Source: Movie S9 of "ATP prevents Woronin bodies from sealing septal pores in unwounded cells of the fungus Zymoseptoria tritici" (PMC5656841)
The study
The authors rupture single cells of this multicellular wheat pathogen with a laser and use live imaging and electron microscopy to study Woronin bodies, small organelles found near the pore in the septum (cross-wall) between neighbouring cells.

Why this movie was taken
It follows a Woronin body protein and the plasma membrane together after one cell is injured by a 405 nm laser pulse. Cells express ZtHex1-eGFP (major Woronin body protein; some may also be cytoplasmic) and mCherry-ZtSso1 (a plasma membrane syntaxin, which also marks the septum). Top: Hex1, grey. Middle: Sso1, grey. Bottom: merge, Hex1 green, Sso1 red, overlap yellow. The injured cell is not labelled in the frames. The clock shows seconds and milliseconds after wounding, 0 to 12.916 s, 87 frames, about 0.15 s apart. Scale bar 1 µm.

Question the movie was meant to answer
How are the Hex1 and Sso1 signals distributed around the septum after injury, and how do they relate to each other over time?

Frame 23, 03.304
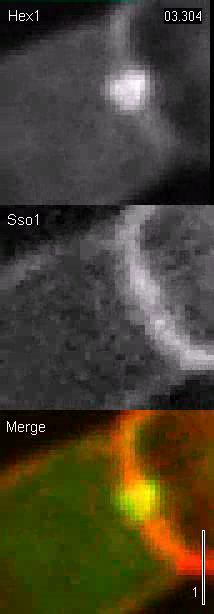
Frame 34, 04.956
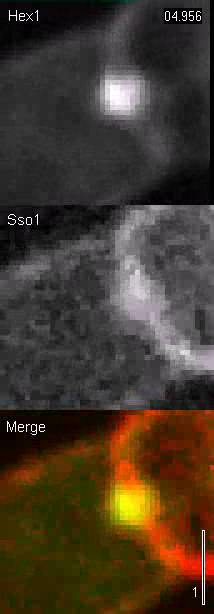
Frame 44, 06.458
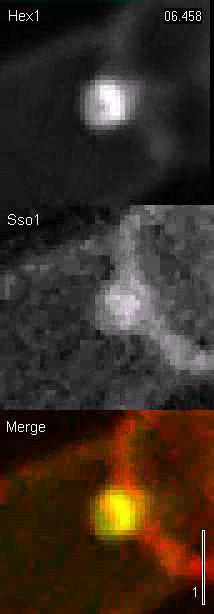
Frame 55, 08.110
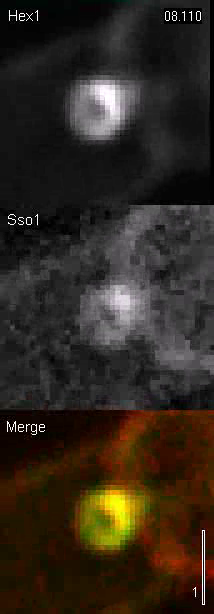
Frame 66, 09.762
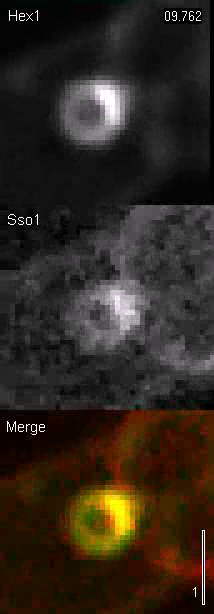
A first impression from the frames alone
Sso1 gathers at the focus one to two seconds before the pocket hollows. Seen: the Sso1 line thickens at the focus from about 4.5 s, is a rounded patch by about 5.1-5.4 s, and only later (6.3 s dimple, 7.2-7.5 s clear centre) does Hex1 open into a ring. The order suggests that membrane rearrangement precedes inflation. Inference: folded or pushed-out membrane may form a reservoir that later inflates, or syntaxin-dependent fusion may add membrane. Fading of the flanks and any GFP bleed-through could inflate the apparent enrichment.

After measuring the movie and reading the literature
Solid membrane patch may be an unresolved balloon
In the one cell filmed in both colours, membrane at the plugged pore thickens into a solid-looking patch about two seconds before a hollow balloon is visible, but the film cannot show whether this is a separate step or simply the balloon while still too small to look hollow.

Limits first: this is one cell, the only two-colour balloon in the paper's movies that I could examine. Raw intensities, z-stacks, single-colour controls and a second membrane marker are missing, and the test of which channel moves first gave contradictory results.

When one hyphal cell is burst, the septum bows toward it and occasionally a membrane balloon appears at the plugged pore (source paper). The first reader saw Sso1 gather there before the balloon opened.

That observation is confirmed. Sso1 is no brighter at the Hex1 focus than beside it at first (0.8-1.1 of the flanks over about three seconds). It then broadens locally to 0.61-0.68 um while the flanks stay near 0.4 um, and the ratio reaches 1.25 at 5.0-5.4 s and 1.67 at 6.3 s. A dark centre appears in Hex1 from 6.6 s, clear at 7.2 s, and in Sso1 at about 7.2 s. Both panels are rescaled. With noise as a rough gain ruler, integrated Sso1 at the focus rises about 1.7-fold between 4.5 and 6.3 s, back to its starting level, while flanks fall.

Whether rearrangement precedes inflation cannot be told. By width, Hex1 departs first in 9 of 9 analysis settings; by the injured-side edge, Sso1 departs first in 9 of 9; and Hex1 degraded to Sso1-like noise loses its onset in 24 of 60 runs. The Hex1 area stays near 0.6 um until about 6.5 s.

A plain alternative fits: a small balloon looks solid. Simulated hollow shells show no dip up to 0.4 um and 0-12% at 0.5 um, though at 0.6 um sharper blurs would show one. In Hex1 alone, Movie S8 #4 shows a solid bump at about 9.5 s and a ring at about 10.4-10.7 s. I put this at about 60%, and a separate reservoir stage at about 18%; neither mechanism is tested here.

Green bleed-through could contribute, since imaging was simultaneous and Hex1 brightens in the same interval. As main cause it is unlikely: no red excess at time zero, no red loss when green cytosol drains, at most slight red at a cytoplasmic Woronin body. Three septa in two movies without balloons show no rounded patch, though red is uneven there.

Fig 2i prints the same order, solid patch at 5.5 s and rings from 6.9 s. The text read explains the balloon as sealed membrane extended by pressure and does not discuss the solid stage. Low novelty.

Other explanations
1. Membrane gathers or folds first and inflates later (about 18%). For: solid patch about 2 s before a visible hole; noise-scaled rise; Sso1 edge earlier than Hex1 edge in 9 of 9 settings. Against: Hex1 width earlier in 9 of 9; a blurred small pouch predicts the same order.
2. Syntaxin-dependent vesicle fusion adds membrane (about 4%): no vesicle marker; the integrated signal returns only to about its starting level.
3. GFP bleed-through as main cause (about 8%; minor share possible). For: simultaneous 488/561 imaging through a Dual-View splitter; Hex1 focus roughly doubles against intact cytosol from 4.5 to 6.3 s; late Sso1 and Hex1 images correlate at 0.95-0.97; in the lower septum of file s009 red at the focus exceeds the left flank in most later frames sampled, though not the right. Against: no red excess at the bright focus at 0 s (0.8 of flanks); green cytosol drains 86 to 26 while the red interior goes 44 to 50; a cytoplasmic Woronin body in Movie S6 at green 215 against 112 has red 63 against 52.
4. Flank fading or rescaling only (about 5%): explains part of the ratio, not the local broadening.
5. Refocusing or septum tilt (about 5% as main cause): no z data.

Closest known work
Nearest: PMC5656841 (opened; source), Fig 2i: same event, same order, explained as pressure-driven ballooning. Left over: measured timing and the unresolved question whether the solid stage is separate.
PMC5745230 (opened by keyword; review of Woronin body sealing): septum bending and plugging with mCherry-Sso1; no match for 'balloon' or 'bulg'.
PMC10023807 (opened by keyword; Aspergillus oryzae septal pore proteins): suggests plugging may need plasma membrane resealing; no membrane time course in the passages returned.
Other hits seen only as openings; none described syntaxin gathering at a wounded pore.

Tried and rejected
The first version of this report said Hex1 widens first and so Sso1 does not lead; withdrawn, because the edge measure gives the opposite order in 9 of 9 settings and the noise-matched test missed the Hex1 onset in 24 of 60 runs. Absolute Sso1 intensity: unusable because of rescaling. Hex1 half-maximum area: stayed about 0.6 um until about 6.5 s, which also speaks against clear Hex1 growth before then. Septum-referenced profiles after about 7.5 s: flank fit fails. Automatic hole index in Movie S8: too noisy; judged by eye. Red at the Hex1 focus in file s009: septal Sso1 too uneven for a tight bleed-through limit. Movie S3: no central Sso1 patch in 3 septa, by eye, with no Woronin body label.

